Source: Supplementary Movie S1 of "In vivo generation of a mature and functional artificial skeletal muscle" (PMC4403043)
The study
The authors embed mesoangioblasts (vessel-associated muscle progenitor cells) from adult C57 mice in PEG-fibrinogen (PF), a light-cured hydrogel, and test whether the combination can be used for skeletal muscle engineering, in culture and after implantation in mice.

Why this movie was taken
It belongs to the in vitro description of the cells inside the gel. According to the supplementary legend, it films a myotube derived from mouse mesoangioblasts 5 days after encapsulation in PF. Constructs were kept 24 h in serum-containing growth medium, then moved to serum-depleted differentiation medium. It is a single greyscale transmitted-light view with no fluorescent marker. The gel is three-dimensional, so objects lie in different focal planes and some are blurred. No clock, scale bar or label is visible in the frames supplied; frame interval and playback speed are not given. The main text cites Movie S1 for the cells' behaviour within the gel in more general terms than the legend, so the exact match is not certain.

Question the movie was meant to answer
What, if anything, do the cells or myotube in the gel do over the recording, in position or shape?

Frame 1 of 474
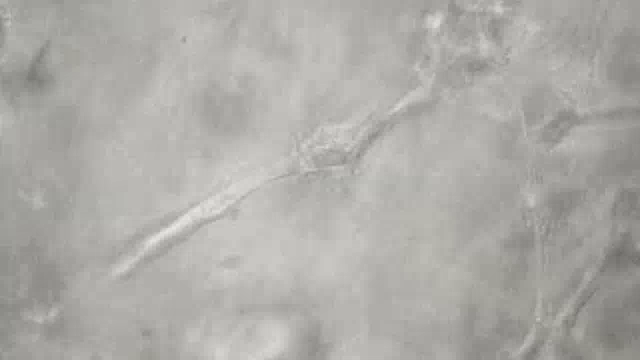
Mesoangioblasts are vessel-associated progenitors that can enter the muscle lineage. In other work, serum withdrawal drives such cells out of the cell cycle, and they switch on myogenic genes and fuse into multinucleated myotubes, which then assemble sarcomeres and the calcium-release machinery that triggers contraction. In PF, the fibrinogen portion offers integrin-binding and protease-sensitive sites, so cells can grip and carve paths through it, while the PEG sets the mesh and stiffness.

By day 5 the main cell has spread and polarised within the gel: it forms a long, narrow spindle with a thick, granular middle, probably where nuclei and organelles gather. One arm tapers to an end in the gel, while the other reaches a rough, granular cluster, perhaps other cells or debris. Nearby, thin processes meet and branch, so other cells have also elongated, some at other depths. The shape fits a young myotube, but without visible nuclei or striations a single elongated mesoangioblast remains possible.

The movie asks what this cell can do. Repeated shortening that recoils would point to working sarcomeres and excitation; slow extension of a tip would point to actin-driven migration; uniform shift of everything would be gel drift. One frame cannot yet separate these.

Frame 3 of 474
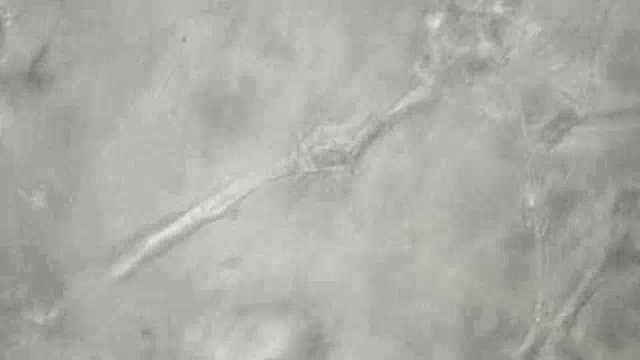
The myotube holds its length and position over these first frames: its tapered tip, thick middle and the junction with the granular cluster all stay in place, and the neighbouring processes do too. The slightly crisper texture in its thick middle comes from image compression, so it is not evidence of moving organelles.

The cell is therefore neither visibly shortening nor advancing here, and the gel is not drifting. With an unknown frame interval, this stillness does not tell us whether the cell can contract. A myotube with working sarcomeres would also look like this between twitches, while cytosolic calcium is low and troponin-tropomyosin keeps myosin off actin. An immature myotube or a slowly migrating cell would look the same over so few frames. The steady position does give a resting baseline against which any later shortening can be judged.

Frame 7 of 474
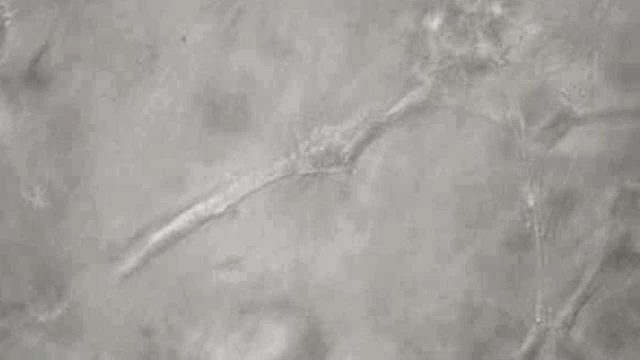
The myotube contracts: it shortens by about 1.6% of its visible length, and its two sides close on each other. The free arm slides inward while the thick granular middle, with the dark oval inside it, slides the opposite way, toward that arm. The junction with the granular cluster follows the middle by a smaller amount. Opposite movements toward a nearly still zone in the inner arm exclude gel drift, and sharpening at the tip could not produce them.

Most of the shortening lies between the outer free arm and the middle, where it reaches about 4% of that segment. Tension is therefore probably generated there, and it pulls on both ends. Neighbouring processes shift very slightly toward the cell, so the pull probably reaches them through the compliant gel or through the granular cluster.

Calcium-triggered sarcomere sliding is the likely motor, but non-muscle actomyosin could also gather a cell toward its centre. A quick return to the resting length would favour a twitch, whereas a lasting one-way shortening would favour slow retraction. No recoil has appeared yet.

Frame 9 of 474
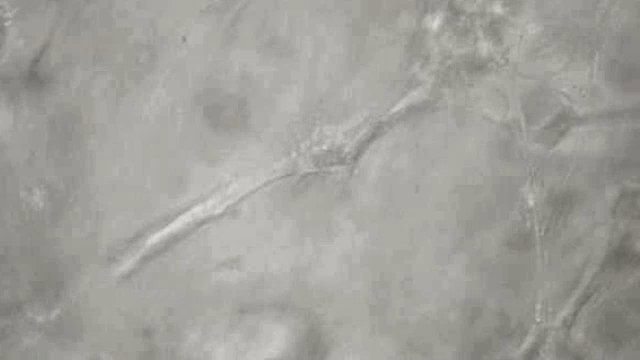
The myotube is relaxing, which makes a twitch much more likely than tip withdrawal. The free arm slides outward and the granular middle slides back the other way, each recovering roughly half or more of its displacement. A small bulge along the arm's edge moves outward with the tip, so the arm shifts as a unit. The junction with the granular cluster is also returning but lags, and the neighbouring processes are back in place.

Both halves moving apart together means that tension has fallen within the cell; protrusion at one end would not move the middle. In other muscle cells, relaxation follows when SERCA pumps return calcium to the sarcoplasmic reticulum and crossbridges detach; stretched gel and elastic proteins such as titin can then pull the cell back. That probably applies here, although neither calcium nor sarcomeres are visible. One cycle does not establish rhythmic beating; repeats would.

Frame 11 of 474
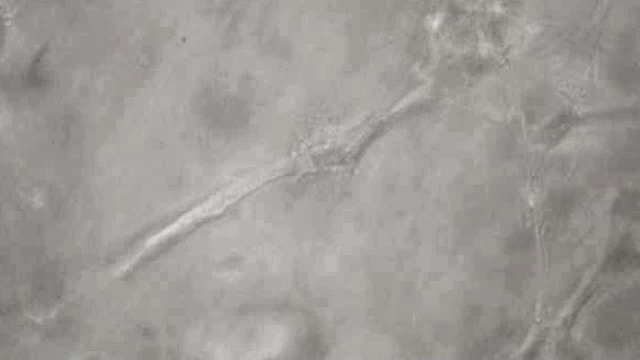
The myotube is finishing its relaxation. The tip slides out a little further and nears its starting position, the granular middle completes most of its return, and the junction with the granular cluster is back in place. A small residual displacement of the arm's edge remains. The recovery slows as it nears the resting length, as an elastic return should; steady actin-driven protrusion would not end where the cell began.

If this was a twitch, cytosolic calcium is probably falling back to its low resting level and few crossbridges remain attached, while the gel and its adhesions set the final length. The granular middle looks different from its contracted state partly because the whole region has moved back, although image brightness and sharpness also change here, so organelle movement within it cannot be claimed. Only another shortening from this position would support repeated contraction.

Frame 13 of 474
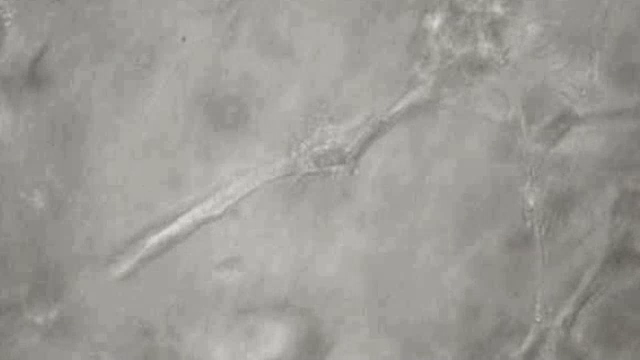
The myotube has now come to rest at its extended length. The tip settles to where it began, the thick middle and the end at the granular cluster keep their places within the scatter, and the neighbouring processes do not move either. The lower edge of the middle looks smoother and a darker oval stands out more clearly there, but this comes with an overall change in image sharpness, so it shows neither local contraction nor a nucleus.

A return to the starting length that then stops fits a relaxed cell, whose length is set by its adhesions and the elastic gel, better than a tip crawling outward, though two frames are a short test. If the earlier shortening was a twitch, the cell has probably not been activated again yet. One excursion followed by rest still cannot establish repeated contraction, and without a known frame interval this pause says nothing about a beating rate.

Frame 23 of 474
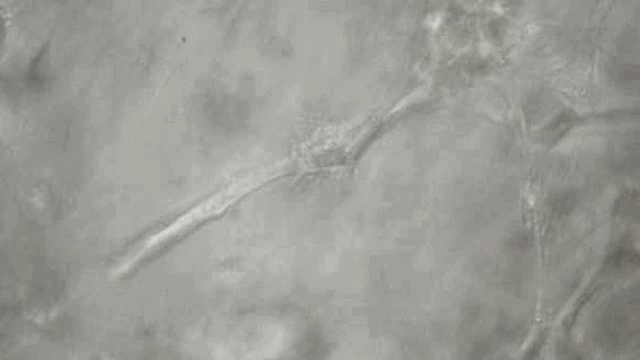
The myotube twitches a second time, at least as strongly as the first. About ten frames after the first peak, the free arm and the granular middle again slide toward each other, shortening the segment between them by about 5%. The movement peaks near frame 17, and by the end of the interval the cell is back at the length it started from. The dark oval travels with the middle. The junction with the granular cluster is drawn in too, and neighbouring processes shift very slightly toward the cell and return.

A repeat with the same pattern and full recovery favours sarcomeres switched on by a calcium pulse over slow non-muscle actomyosin tension, although neither calcium nor striations are visible. Elastic PF and the cell's adhesions, with elastic elements inside the cell, probably restore the set length each time. The tip has neither advanced nor withdrawn overall, which further weakens steady migration or adhesion loss.

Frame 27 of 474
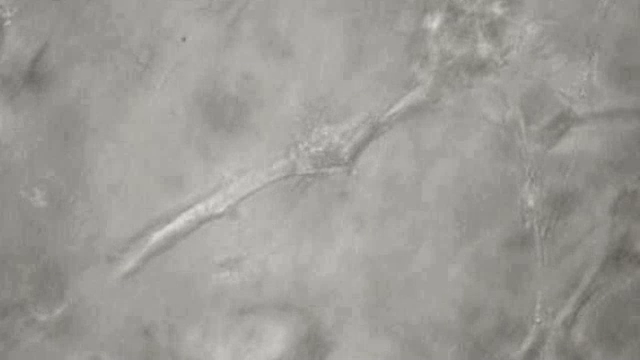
The myotube is at the peak of a third twitch. The whole cell is about 2% shorter than at rest: the free arm has slid inward, the granular middle has slid toward it, and the junction with the granular cluster has followed by a smaller amount. Most of this happened early in the interval and none has yet recovered. Movement from both sides toward a nearly still zone in the inner arm excludes gel drift.

A bright feature in the gel beyond the tip also moves toward the cell, by about as much as the arm, so force probably passes beyond the visible tip through adhesions or a thin extension. The peaks are evenly spaced, about ten frames apart, which suggests that the cell is being activated rhythmically, probably by repeated calcium pulses that switch on its sarcomeres. A slow pull by non-muscle actomyosin would not be expected to recur so regularly. Recoil to the same resting length would complete this cycle.

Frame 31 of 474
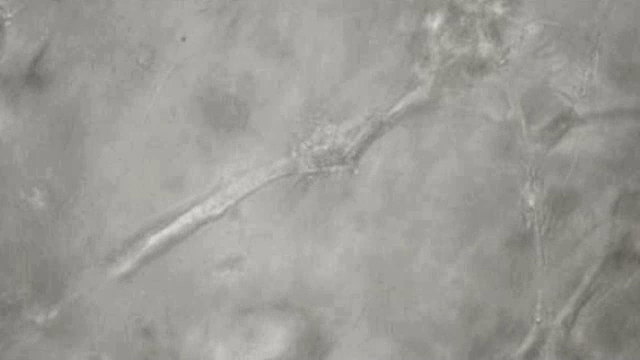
The myotube relaxes, completing its third twitch. Its free tip is back at its resting place by the end of the interval, the arm behind it has nearly returned, and the granular middle slides back away from the arm. The junction with the granular cluster, which had been drawn in slightly, also returns. These parts move in opposite directions, so the gel is not simply drifting.

A curved bright feature beyond the tip moves outward, away from the cell, as tension falls. The arm had probably been pulling on it, directly or through the nearby PF, and both now recoil. That fits elastic relaxation better than actin-driven extension of the tip.

A third shortening and return of the same form makes repeated twitching the best reading, with sarcomeres probably switching off as calcium is cleared. The movements are small beside the whole cell but stand far above the scatter.

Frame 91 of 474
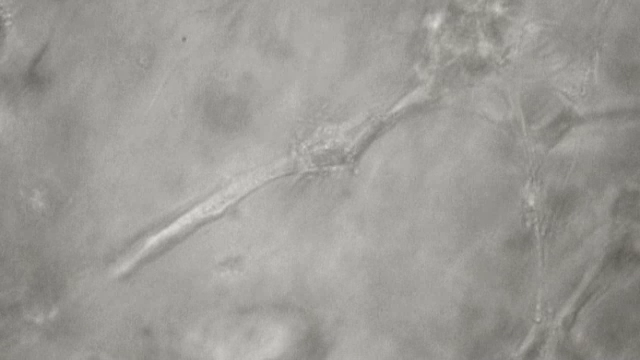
The myotube twitches twice more and then falls silent. A fourth twitch, near frame 37, ends the early run of contractions ten frames apart; a single fifth comes near frame 71. In each, the free arm and granular middle close on each other, then return to the same resting length. From about frame 77 to the end of the interval nothing in the cell moves beyond the scatter.

The loss of rhythm is therefore probably a change in excitation rather than in contractile strength, since the isolated twitch was nearly as large as the earlier ones. Spontaneous depolarisation or internal calcium release may have stopped reaching threshold, but neither is visible.

The tip, the arm's bulge, the middle and the cluster junction lie where they were before the twitches, and the neighbouring processes keep their branch points. The cell has not crawled through the PF or torn loose from it. The darker oval in the middle keeps its resting place after riding along with each contraction, so it is probably a real structure, perhaps a nucleus; without a nuclear stain neither that nor multinucleation is established.

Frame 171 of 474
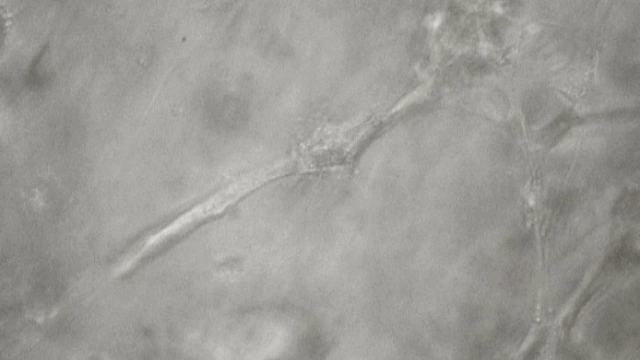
The myotube breaks a long silence with a twitch late in this interval. After remaining still until about frame 165, it shortens abruptly within about two frames, by about 1.5% of its visible length, and has almost relaxed by frame 171. The free arm and the granular middle move toward each other, and the junction with the granular cluster is drawn in slightly. A bright feature beyond the tip is pulled toward the cell and released with it, so the arm probably pulls on the PF or on a continuation of itself.

A sudden pull from rest, then quick release, fits sarcomeres switched on by a calcium pulse better than slow non-muscle actomyosin tension, although neither calcium nor striations are visible. What triggers it, perhaps spontaneous electrical activity, remains unknown. The long quiet shows that the cell can stop firing without losing its ability to contract.

Compared with frame 91, resting length, anchorage and shape are unchanged. The twitches have not torn the cell loose, and it has not migrated.

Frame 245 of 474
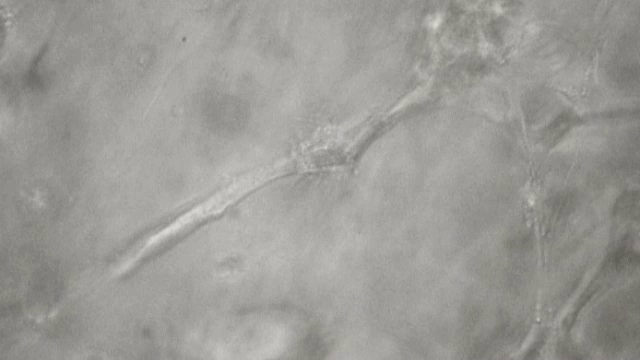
The myotube has entered a train of regular twitches. Six full contractions occur in this interval, peaking 12 frames apart from frame 181 to 241, and each returns to the same resting length before the next begins. In the latest cycle the free arm and granular middle slide toward each other, so that the segment between them shortens by about 5% and the whole cell by nearly 2%. The arm on the cluster side is slightly stretched as the middle is pulled away from it. Contractile force therefore probably arises mainly in the free arm and middle, while the far arm behaves more like an elastic tether.

The bright feature beyond the tip moves in and out with the arm, and faint strands run between them. It may be gel, a thin out-of-focus extension of the cell, or another cell being pulled.

Such even spacing suggests a spontaneous pacemaker within the cell, with calcium release and reuptake completing each cycle. Neighbouring processes shift slightly toward the myotube in step, at a small fraction of its movement, so they are probably pulled passively rather than contracting. The tip gains no ground, which argues further against migration.

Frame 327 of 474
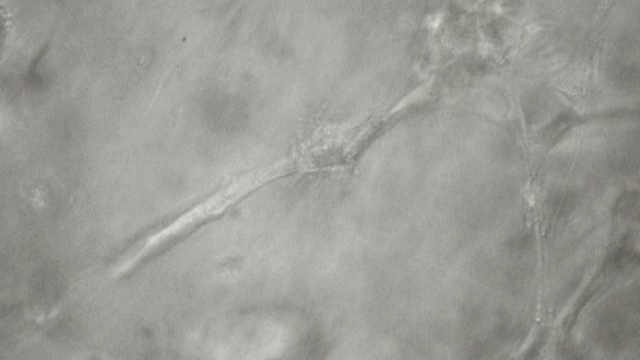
The myotube keeps firing in its train and is just finishing a twitch. Seven contractions peak between frames 253 and 323, spaced 10-12 frames apart except for a longer gap of 16 before the last. That last one is full-sized, with the free arm and middle closing on each other as far as in the previous cycles, and by frame 327 the tip is back at rest while the rest of the cell has nearly returned. Undiminished size through the train gives no sign of fatigue in calcium release, its reuptake or the crossbridges.

The bright feature beyond the tip moves in nearly as far as the tip does. Passive gel should usually be displaced less with distance from the pulling point, so the faint strands between them probably include a thin, out-of-focus extension of the myotube or a taut fibre, with the true anchor farther out.

The junction with the granular cluster and neighbouring processes are tugged slightly and return each time. Many activations have therefore left anchorage and shape intact, with no net migration. The lengthened last gap may reflect slowing of the pacemaker, although one interval cannot show that.

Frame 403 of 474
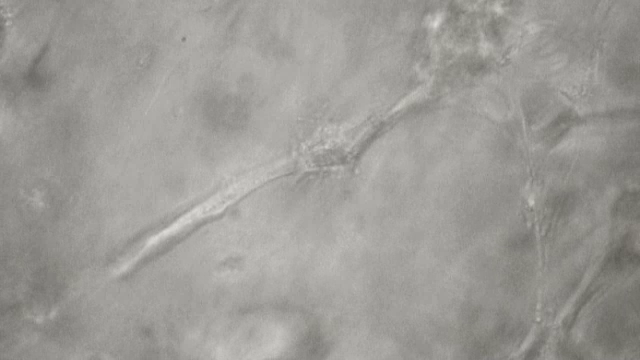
The myotube has stopped firing. After the last small remnant of relaxation at the start of this interval, no part of it moves beyond the scatter up to frame 403. At the spacing of the preceding train, this silence would have held about six twitches, so it is a real cessation rather than a chance gap between beats.

The cell therefore alternates between bursts and rest; it does not beat steadily. Between bursts, cytosolic calcium is probably low, with the elastic gel and adhesions setting the arm's length. The train ended without its contractions shrinking, so loss of excitation explains the pause better than exhaustion of the sarcomeres, although membrane voltage and calcium are unseen.

The granular middle, the cluster junction, the neighbouring processes and the faint strands beyond the tip keep their arrangement, so the cell shows neither net migration nor detachment.

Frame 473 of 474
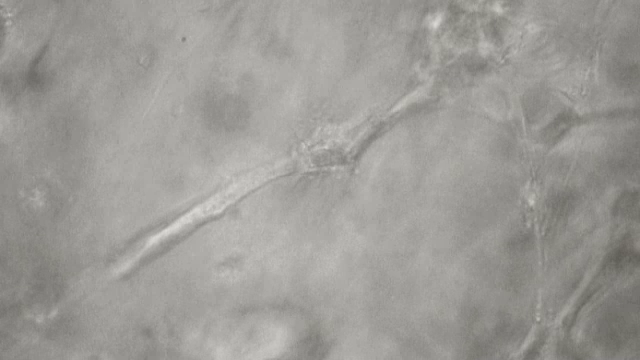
The myotube ends the movie still able to twitch. After the silence continues to about frame 443, it contracts near frame 445 and again near 467. In the last twitch the free arm and granular middle close on each other over two to four frames, shortening the cell by about 1.4%, and reach rest again within the next four to six. The bright feature beyond the tip moves in and out with the arm, while the cluster junction and neighbouring processes are tugged slightly and return. The quiet stretch was therefore rest, not loss of contractility.

A pull faster than its release is typical of muscle twitches in other work, where calcium release is quicker than its reuptake by SERCA and crossbridge detachment. That probably applies here, although calcium, sarcomeres and the trigger remain unseen. The two twitches are about 22 frames apart, so activation has resumed more slowly than in the last train.

Tip position, shape and anchorage match frame 403. The cell therefore contracts intermittently against an elastic PF that helps restore its length, and it does not measurably migrate during the recording. Whether it has fused into a multinucleated fibre cannot be judged here.

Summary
Mesoangioblasts can enter the muscle lineage. Here, one long cell anchored in PF, probably a young myotube, shortened and recoiled 21 times without crawling. Four early twitches peaked ten frames apart (frames 7, 17, 27 and 37), a single one came at 71, a train of 14 ran from 167 to 323 at intervals of 10-16 frames, and two more came at 445 and 467. The cell was silent from about 77 to 165 and from 329 to 443. In each twitch the free arm and the thick middle slid toward each other around a nearly still zone in the inner arm. The whole visible cell shortened by about 1-2%, and the segment from the outer arm to the middle by about 4-5%; all returned to the same resting length. Pull took up to four frames and release four to six. Calcium-driven sarcomeres probably pulled, with elastic PF, adhesions and the cell's own elasticity restoring length.

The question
The cell twitches repeatedly, changing length briefly, but does not migrate. The movie answers this clearly for position and shape. Frames 7, 17 and 27 show shortened states against rest at 3, 13 and 23. Tip, anchorage and overall shape match between frames 1 and 473, with no measurable net movement. Neighbouring processes and the granular cluster moved in step toward the cell, but by only a small fraction of its movement, so they were probably tugged passively. The arm and middle moved in opposite directions, which rules out drift. The movie only partly supports mechanism and identity: calcium, striations and multiple nuclei are unseen. Earlier work found spontaneously contracting, myosin-heavy-chain-positive fibres from mesoangioblasts in the same kind of gel (PMC3579757), which makes muscle contraction the likely explanation. Without a frame interval, beating rate in real time and slow migration over hours cannot be judged. Each image appears twice in the file, so timing is resolved only to two frames.

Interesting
1. The cell fires in trains. The early run and the long train share a spacing of about 10-12 frames, separated by long silences, and twitches did not shrink before the long silence. This could mean a spontaneous pacemaker that switches on and off. The pattern is sure; the cause is a guess. Calcium and voltage imaging with known timing, plus blockers of sodium channels or calcium release, would test it.

2. The contraction is uneven along the cell. Shortening is concentrated between the outer free arm and the middle, while the arm toward the granular cluster is slightly stretched. The middle slides as a body, carrying the dark oval, perhaps a nucleus; this, rather than fading, explains the flicker of its dark band. The motion is sure. Whether sarcomeres are confined to the active segment is a guess; alpha-actinin and nuclear labels with fast 3D imaging would tell.

3. A bright feature beyond the tip moves nearly as far as the tip, with faint strands between them. The cell may extend further than it appears, or pull on a taut fibre or another cell. The coupling is sure; its nature is not. A membrane dye, labelled fibrinogen and beads would separate these and map force.

